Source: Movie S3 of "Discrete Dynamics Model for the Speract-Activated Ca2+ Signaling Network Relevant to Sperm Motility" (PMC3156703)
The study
The authors build a logical network model of the signalling pathway that speract, a peptide from the egg jelly, triggers in sea urchin sperm. They test model predictions by imaging calcium in sperm treated with channel blockers.

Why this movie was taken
To test the role of high voltage-activated calcium channels, using verapamil as their inhibitor. Swimming Strongylocentrotus purpuratus sperm are loaded with Fluo-4, a fluorescent calcium indicator. Caged speract (CS, 10 nM) is released by a 200 ms UV flash. Left panel: caged speract alone; right panel: caged speract plus 10 µM verapamil. Fluorescence is in pseudo-colour; for Movie S1 the scale is given as blue minimum to red maximum, and it is probably the same here. Yellow circles are authors' marks on some sperm. Recorded at 120 frames per second, 40× objective, played 20 times slower. A clock in ms is printed in the last frame but not the first; its zero point is not stated. Scale bar 25 µm.

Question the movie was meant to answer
When, if at all, does sperm calcium change after speract release, and does verapamil make any difference?

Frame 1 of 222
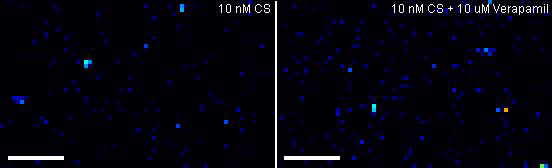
Sea urchin sperm read the egg's peptide speract through a signalling chain in the flagellar membrane. In earlier work, speract binding raises cGMP, which opens potassium channels and hyperpolarizes the cell. This relieves voltage-gated calcium channels of inactivation and engages HCN channels and exchangers that help bring the voltage back. As the membrane depolarizes, calcium channels open, and the resulting calcium pulses make the flagellar beat asymmetric, so the sperm turns. Between pulses, calcium is cleared and swimming straightens.

Uncaging delivers speract to all the sperm almost at once, so the timing of their calcium response can be followed. Verapamil tests whether high voltage-activated channels carry part of that influx, though it may not be perfectly selective.

The sperm are probably still at rest, before the flash, although no clock confirms it. Fluo-4 is weak in both conditions: a few small clusters that are probably sperm stand out modestly, with no outlined head or flagellum, and many single dim specks could be detector noise. Two brighter points in verapamil could be sperm with higher calcium or more dye, or noise, so they do not yet show a drug effect. Swimming paths cannot be judged from one frame.

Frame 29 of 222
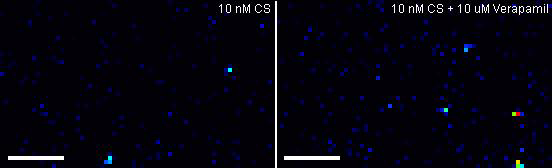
The sperm are swimming along smooth, gently curved arcs, and neither group shows a shared calcium rise yet. The brightest clusters move steadily and can be followed in both conditions, so they are cells rather than detector noise. The orange point in verapamil noted earlier also belongs to a moving sperm, and its signal soon falls. If every recorded frame is shown, this interval lasts about 0.23 s. One sperm without drug then covers roughly 45 µm, near 200 µm/s, a normal sea urchin swimming speed.

The arcs bend in one direction without a sharp turn, as expected of the mildly asymmetric resting beat near a surface. Fluo-4 flickers within single cells, probably because each covers only a few pixels and shifts in focus. Some brighter sperm appear in verapamil, mostly as they enter the field, and may simply hold more dye. The cells are probably still before the flash or in the response delay, so verapamil's effect remains untested.

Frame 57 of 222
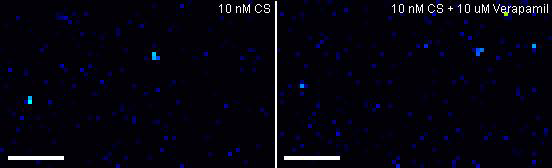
Sperm in both conditions are still swimming in their resting pattern, and verapamil does not visibly disturb it. The gentle arcs seen earlier now close into circles, all bending the same way. A central sperm without drug turns through more than a third of a circle, at about 200 µm/s with a radius near 15 µm. A tracked verapamil-treated sperm swims at similar speed and curvature, so the flagellar motor and resting beat asymmetry appear intact.

No calcium rise is shared or sustained. Both tracked sperm without drug brighten briefly, but their Fluo-4 signal falls again within tens of milliseconds and later flickers. The brightest verapamil-treated sperm left the field, so the group's dimming is not a calcium fall. One brief bright cluster there arises as two sperm cross.

None makes the sharp turn expected of a speract-evoked calcium pulse. The channels verapamil targets are therefore probably not yet being called on.

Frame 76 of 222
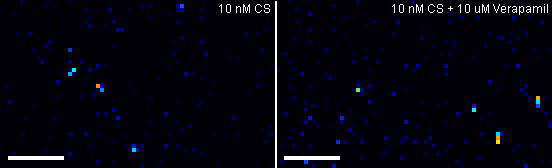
The sperm are still swimming their resting circles in both conditions, and no group-wide calcium rise has begun. If every recorded frame is shown, about 0.16 s has passed. One drug-free sperm turns through roughly a third of a circle at about 250 µm/s, and a verapamil-treated sperm turns by a similar amount in the same direction. Their curvature stays smooth, without the sharp turn expected of a strong calcium pulse.

Individual Fluo-4 signals are less uniform than before. The turning drug-free sperm brightens, fades partway and brightens again, while its neighbours stay low. With verapamil, one sperm enters already bright and stays so, which may reflect more dye or higher resting calcium. Another brightens at the end, while a third flashes briefly. These changes are out of step and occur in both groups, so focus, detector noise or spontaneous calcium fluctuations could explain them. They show neither a clear speract response nor a block by verapamil.

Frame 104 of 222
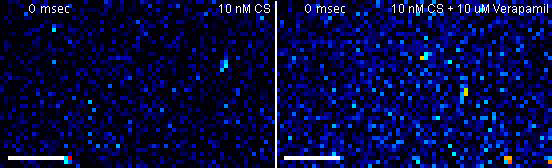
The sperm have just been exposed to speract: the UV flash falls within this interval. Its light saturates the whole field in both conditions, hiding every cell, and the clock's 0 ms appears in the first frame after saturation ends. Zero therefore marks the end of the flash, so speract has been accumulating for up to about 0.2 s already, and the resting circles seen earlier were before the stimulus.

Signal is still raised between the cells as well as on them, more strongly with verapamil. Fluo-4 is loaded inside sperm, so this is probably residual flash light or fluorescence it excited, not calcium entry. It also adds to each sperm's apparent calcium.

No shared calcium pulse stands out once cells are visible again, but any change during the flash would have been missed. Without drug, one sperm at the field's edge is very bright while another stays modest; with verapamil, a few bright sperm resemble those seen before. In earlier work, cGMP synthesis and potassium-driven hyperpolarization precede the main calcium influx, so these steps may be under way without raising calcium. Verapamil's effect on influx remains untested.

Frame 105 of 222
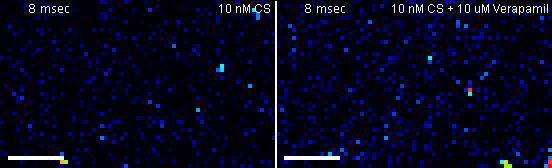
The sperm show no speract-evoked calcium pulse 8 ms after the flash ends. Signal between the cells drops sharply within one frame, most clearly with verapamil, while the sperm remain visible. Calcium clearance inside cells cannot explain a fall in the space between them, so this is probably residual flash-related light dying away. The cells have already met some speract, because release began during the flash.

Individual Fluo-4 signals change in opposite directions: with verapamil, one sperm dims while another brightens; without drug, the sperm at the field's edge dims. Each cell covers only a few pixels, so this is within the earlier flicker. Each moves only a couple of micrometres, too little to reveal a turn. Cyclic GMP and voltage changes may be under way unseen, but verapamil's effect remains untested. The 8 ms step confirms that consecutive recorded frames are shown here.

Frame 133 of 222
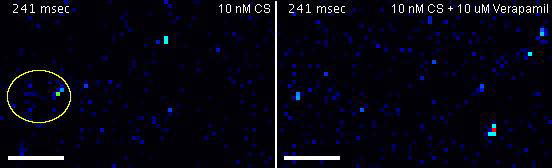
The sperm probably remain in the delay between speract binding and the main calcium influx. By 241 ms, neither group shows a shared, sustained Fluo-4 rise, a clearly lit flagellum or a sharp turn. Two drug-free sperm turn smoothly through roughly 150° and one verapamil-treated sperm through roughly 110°, at about 165–215 µm/s and in the same direction as before. Turning stays near 0.5–0.8° per ms, so the resting beat persists with and without the drug.

The authors now mark one drug-free sperm, presumably because it is about to respond. Its signal dims, brightens and dims again along its arc, so no lasting calcium rise can yet be read. With verapamil, the sperm that was strongest near the middle dims, while another enters already bright and stays so, probably from dye load or resting calcium.

In a companion recording from the same study, the first drug-free flagellum also lights only about 0.3 s after the flash, so this silence is expected. cGMP and voltage would change first, invisibly to Fluo-4, so the verapamil test still awaits a drug-free pulse.

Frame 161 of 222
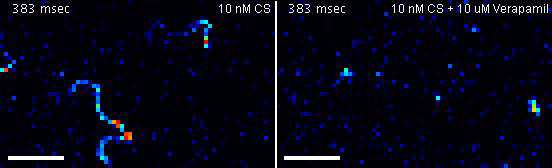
Speract has now triggered calcium entry in drug-free sperm, but no matching rise appears with verapamil. Fluo-4 begins to light the flagellum of the sperm marked earlier at about 258 ms, and by 283 ms outlines it clearly. A second follows at about 300 ms, a third enters already bright at that time, and a fourth skimming the field's edge shows a short lit stretch by about 350–370 ms. In the first, the head brightens together with the flagellum within about 25 ms, so this recording cannot order them. Influx through flagellar channels is expected from earlier work.

Flagella of the first two bend into hooks as their heads swing round, but the first sperm's path keeps turning at about 0.6–0.7° per ms, no faster than its resting circle. The calcium rise therefore brings no sharp turn here. By 383 ms, the first and third sperm nearly meet, so their joined outline is two cells.

Verapamil-treated sperm keep swimming and flickering, with no flagella lit. The drug may be blocking or delaying influx through high voltage-activated channels, though an upstream or off-target effect, or ordinary variation between cells, could explain this too.

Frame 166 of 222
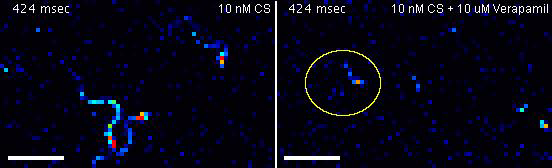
Speract-evoked calcium stays high in the drug-free sperm, while one verapamil-treated sperm shows a weak, late sign of a response. The two sperm that were nearly touching pass and separate with heads still near the scale maximum and flagella lit, so influx or slow clearance is holding calcium up for tens of milliseconds. The second sperm also keeps its bright head and a fainter flagellum. Bends change position continually along these flagella, so high calcium has not stopped the beat. Heads advance at about 200–260 µm/s, without a new sharp turn.

With verapamil, the authors circle a sperm from 391 ms. Its head brightens, dims and brightens again, and a short, faint trail, probably proximal flagellum, follows it in the frames from 399 ms. This is probably a small delayed calcium rise through incompletely blocked or other channels, although focus flicker is not excluded over so few frames. Another treated sperm has a very bright head but no lit flagellum, so head signal alone is a poor guide. Verapamil-treated flagella still carry much less calcium signal than drug-free ones.

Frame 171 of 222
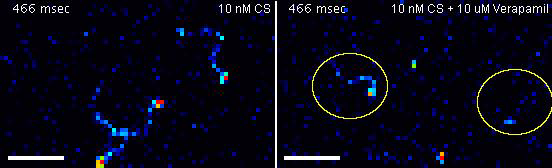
Calcium is now rising in the flagellum of at least one verapamil-treated sperm, so the drug does not abolish the speract response. In the first circled sperm, Fluo-4 outlines a short stretch behind the head in every frame, continuing the trail that began near 399 ms, and by 466 ms it forms a hook roughly 15 µm long. Its persistence and changing bends argue against focus flicker. That onset is about 140 ms after the first drug-free one, and the signal is fainter and shorter, as expected if some channels escape block or verapamil-insensitive ones carry the influx. A slower cell could look the same. A second treated sperm is circled at 466 ms but shows only a dim signal so far; others have bright heads and no lit flagellum.

Drug-free sperm still hold high calcium. The second sperm's flagellum becomes easier to trace, while the first's looks dimmer as its head reaches the field's edge, from clearance or focus. The forked outline is the crossing flagella of the first and third sperm. All continue beating, with no new sharp turn.

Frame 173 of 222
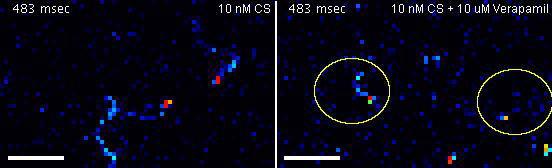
Calcium stays high in the drug-free sperm and is still building in the first circled verapamil-treated sperm, so a late response rather than a complete block holds up. That sperm's head climbs from mid-to-high signal to the scale maximum, while its flagellum remains lit for about 15 µm and changes from a hook to an S-shaped bend. This probably reflects influx through unblocked or verapamil-insensitive channels. In the second circled sperm, the head brightens over three frames without a lit flagellum, which is still too little to separate from flicker.

Without drug, the first sperm, leaving the field, keeps about 30 µm of flagellum lit, so the dimming noted earlier was probably focus rather than clearance. The third sperm's flagellum fades while its head stays bright, which could be early clearance or defocus. The second sperm's head swings through a wide angle beside a sharp flagellar bend. This fits a calcium-driven turn, but 17 ms is less than one beat, so ordinary head yaw could explain it.

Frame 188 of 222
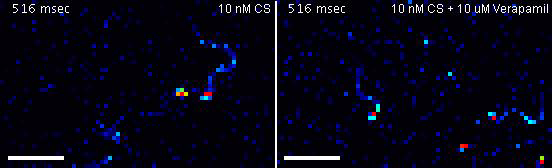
Speract has now raised flagellar calcium in a second verapamil-treated sperm, which strengthens the case against complete block. The brightening head I could not separate from flicker is joined by a lit flagellum, in fragments at 491 ms and clearly at 499 ms. By 516 ms the head reaches the scale maximum and at least 20 µm of bent flagellum is lit. The first treated sperm's flagellum now shows for about 25 µm, though faintly toward the tip. The two treated onsets, near 399 and 491 ms, come about 100–230 ms after the two drug-free onsets that could be seen. Influx probably builds through unblocked or verapamil-insensitive channels, perhaps CatSper, which later modelling made the main calcium source in these sperm (PMC5484689). Others keep bright heads without lit flagella. With so few cells, ordinary variation could explain the delay: in a companion drug-free recording, flagella light anywhere from about 0.3 to nearly 0.6 s after the flash.

Without drug, the second sperm's flagellum is lit for about 40 µm, nearly its whole length, so calcium is raised throughout. The third sperm's flagellum has faded and its head dims slightly, suggesting clearance or defocus.

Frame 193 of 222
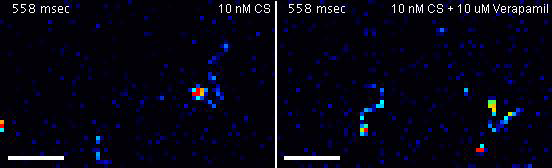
Calcium now stays high in both responding verapamil-treated sperm, and their flagella look as bright as the remaining drug-free ones. My earlier impression of a fainter, shorter response therefore no longer holds: if the drug acts here, it delays influx more than it limits its size. Both flagella stay lit for about 25 µm in every frame, so influx is probably matching or outpacing clearance. Another treated sperm still has a bright head with no lit flagellum.

Dynein motors keep working at this calcium level. In the second treated sperm, bends form near the head and travel tipward about every 25–35 ms, though the head advances only about 5–6 µm in 42 ms and swings from pointing sideways to upward. Its path turns at about 0.7–0.9° per ms, close to the resting circles, so this is probably ordinary circling rather than a sharp calcium-driven turn. The first still swims near 200 µm/s.

Without drug, two bright heads meet and overlap from 541 ms, so their individual signals can no longer be compared. Another bright head appears at the field's edge, already high in calcium or dye.

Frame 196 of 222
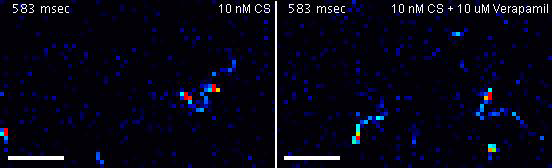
Calcium remains raised in the responding sperm of both groups, with no clear clearance over these 25 ms. Without drug, the two overlapping heads, the second and third sperm, part, and both are still at or near the scale maximum. The third's earlier dimming was therefore more likely defocus than clearance. A long lit flagellum passes beneath the second head, so the lit stretches cannot all be assigned. The lit piece at the field's lower edge follows the first sperm's exit path, so it is probably that cell's flagellum still trailing out of view.

Both responding verapamil-treated sperm keep about 25 µm of flagellum lit, about 85 ms or more after onset, again showing that influx was not abolished. Influx probably still balances extrusion, though saturated heads could hide a slow decline. The second's flagellum goes from V to hook to S and back to an open V in about 25 ms, roughly one beat at 40 Hz. Its path keeps curving at the resting rate, with no sharp turn. A third treated head stays bright without a lit flagellum, and a fourth stays dim.

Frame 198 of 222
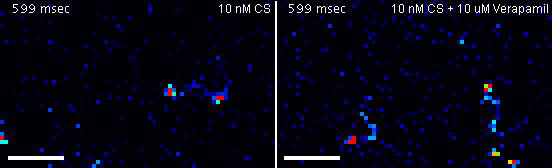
Calcium stays high in the responding sperm of both groups, and no new onset or clear clearance appears in these 16 ms. Without drug, the two heads separate from about 14 to 22 µm, both at the scale maximum. The lit arc between them follows the left-going head, so it is probably that sperm's flagellum, which I could not assign before. Both flagella look dimmer, perhaps from early extrusion or from tilting out of focus, but two frames cannot decide.

With verapamil, both flagella remain lit for roughly 20 µm about 100 ms or more after onset, so influx has not been prevented. The second sperm's open V becomes a hook, then a gently waved, nearly straight line, while its head advances about 3–5 µm. Dynein is therefore still driving forward swimming, and no sharp turn has developed. The first sperm's head swings sideways as its flagellum forms a hook, within the range of ordinary beating. Another bright treated head comes in from the field's edge, probably the sperm that had been skimming it, still without a lit flagellum.

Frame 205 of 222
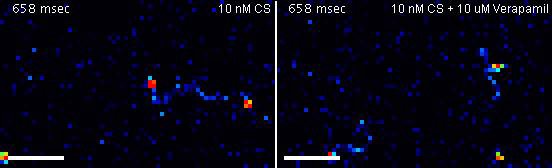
Calcium stays high in the responding sperm of both groups, with no convincing clearance by 658 ms. Without drug, the flagella between the two separating heads fade at 624 ms, are clearly lit again at 641 ms, almost vanish at 649 ms and return at 658 ms. Extrusion and fresh influx are unlikely to alternate that fast, so the dimming I suspected might be early extrusion was probably flagella beating out of focus. Both heads remain near the scale maximum as they move from about 22 to 44 µm apart.

With verapamil, both responding sperm swim about 11 µm, near 190 µm/s, while their flagella keep changing bends. Their signal flickers without a steady fall, and the first sperm's head is partly hidden by the scale bar. A dim treated sperm passes close to the second, still without a comparable rise, so responses differ between cells even under the drug.

No sperm makes a sharp sustained turn. Saturated head signals could still hide slow calcium decline.

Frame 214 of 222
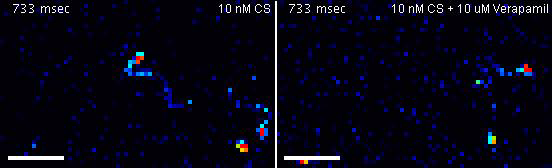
Calcium stays high in the responding sperm of both groups, more than 200 ms after onset in the two verapamil-treated cells, so the late influx leads to a lasting rise. Without drug, one flagellum is still lit for most of its length at 733 ms, again with no lasting clearance. The other's almost disappears around 675–683 ms and is visible again from 691 ms, probably as it beats through focus.

The two drug-free sperm that had separated both curve the same way, turning by about 40–60° in 75 ms at roughly 160–200 µm/s. That is no tighter than the resting circle, so it is probably the normal path. In earlier work, the path's curvature follows calcium's rate of change (PMC8431315), so a plateau need not cause a sharp turn. Another drug-free sperm enters already bright.

With verapamil, the second responder also curves that way, by about 60°, at near 155 µm/s, while the first skims the field's edge, hiding its flagellum. The dim sperm flickers up to mid-range as it passes the second, too briefly to call a response.

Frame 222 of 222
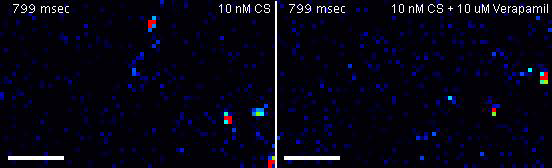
Calcium remains high in the responding sperm of both groups as the recording ends. Without drug, the sperm with the long lit flagellum climbs about 16 µm, near 240 µm/s, on an almost straight path while its head swings from side to side. Dynein is still driving rapid swimming despite raised calcium. Its flagellum almost disappears at 791 ms and returns faintly at 799 ms; the fading could be early extrusion or defocus, and its saturated head cannot decide between them.

With verapamil, the second responder's head stays at maximum, but it advances only about 8 µm, near 125 µm/s, perhaps because it beats less symmetrically or tilts. The first leaves the field. A third treated head brightens late without a lit flagellum, and the dim sperm stays low.

Overall, verapamil treatment goes with flagellar calcium rises about 100–230 ms later, in only some cells, as if high voltage-activated channels speed influx but others can substitute. That remains tentative: few cells are seen, and drug-free sperm in a companion recording vary in onset by nearly 0.3 s.

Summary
Sea urchin sperm detect speract in the flagellum. In earlier work, cGMP and voltage changes precede calcium entry, which alters beat asymmetry and steering. Here, sperm in both conditions first swam smooth resting circles near 200 µm/s, with flickering Fluo-4 and no shared calcium rise. The UV flash then saturated the whole field for about 0.2 s, and the clock's 0 ms marks its end. No response was evident by 241 ms, consistent with a signalling delay. Drug-free flagella then lit at about 258 and 300 ms, a third sperm entered already bright, and a fourth at the field's edge showed a lit stretch by about 350–370 ms. With verapamil, one flagellum stayed lit from about 399 ms, faintly at first, and a second lit at 491–499 ms; both heads then reached the maximum. Calcium stayed high in responding cells of both groups, with flagellar flicker mostly explained by focus and no convincing clearance by 799 ms. Beating and forward swimming continued, and paths turned no more sharply than the resting circles.

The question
The movie answers this partly. Calcium rises after release: drug-free flagella light between frames 133 and 161, first at about 258 and 300 ms after the flash ends. Verapamil is associated with later onset, by roughly 100–230 ms, not loss: no treated flagellum is clearly lit at frame 161, one is faintly by 166 and clearly by 171, and two are by 188. By frames 193–196 their brightness matches the remaining drug-free cells. At least two other treated sperm never show a convincing lit flagellum. This fits high voltage-activated channels speeding influx while unblocked or other channels substitute. However, only a few cells respond, sperm enter and leave, heads saturate, the flash hides the first moments of exposure, and delivered speract may differ between recordings. In a companion recording, drug-free sperm light from about 0.3 to nearly 0.6 s after the flash and some not by then, a spread that covers both treated onsets. A verapamil delay is therefore suggested but not established, and the channel involved is not identified.

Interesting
1. Onset varies greatly between cells given the same flash, in drug-free sperm of the companion recording as well as between the two groups here. Receptor number, membrane voltage or inactivation of calcium channels could set each cell's delay, or uncaging could be uneven. I am confident of the spread but not its cause. Onset times from many sperm with and without verapamil, at several speract doses, would show whether the drug shifts the distribution.

2. Responders keep high calcium, for over 200 ms in those followed, while swimming forward without turning more sharply than at rest. Beating may tolerate a plateau, with turning linked to calcium's rate of change, as earlier work suggests; yet even the rapid rise in the first drug-free sperm brought no tighter turn. I am confident about the persistent signal but unsure of the mechanism, because head saturation hides decline. Unsaturated imaging with beat tracking, and controlled calcium uncaging, could separate level from rate.

3. Some treated sperm have bright heads without lit flagella, and one stays mostly dim. Cells may differ in resting calcium, receptors or drug sensitivity; dye load and focus are equally plausible. Confidence is low. Following many cells from before release, with and without drug, would test it.

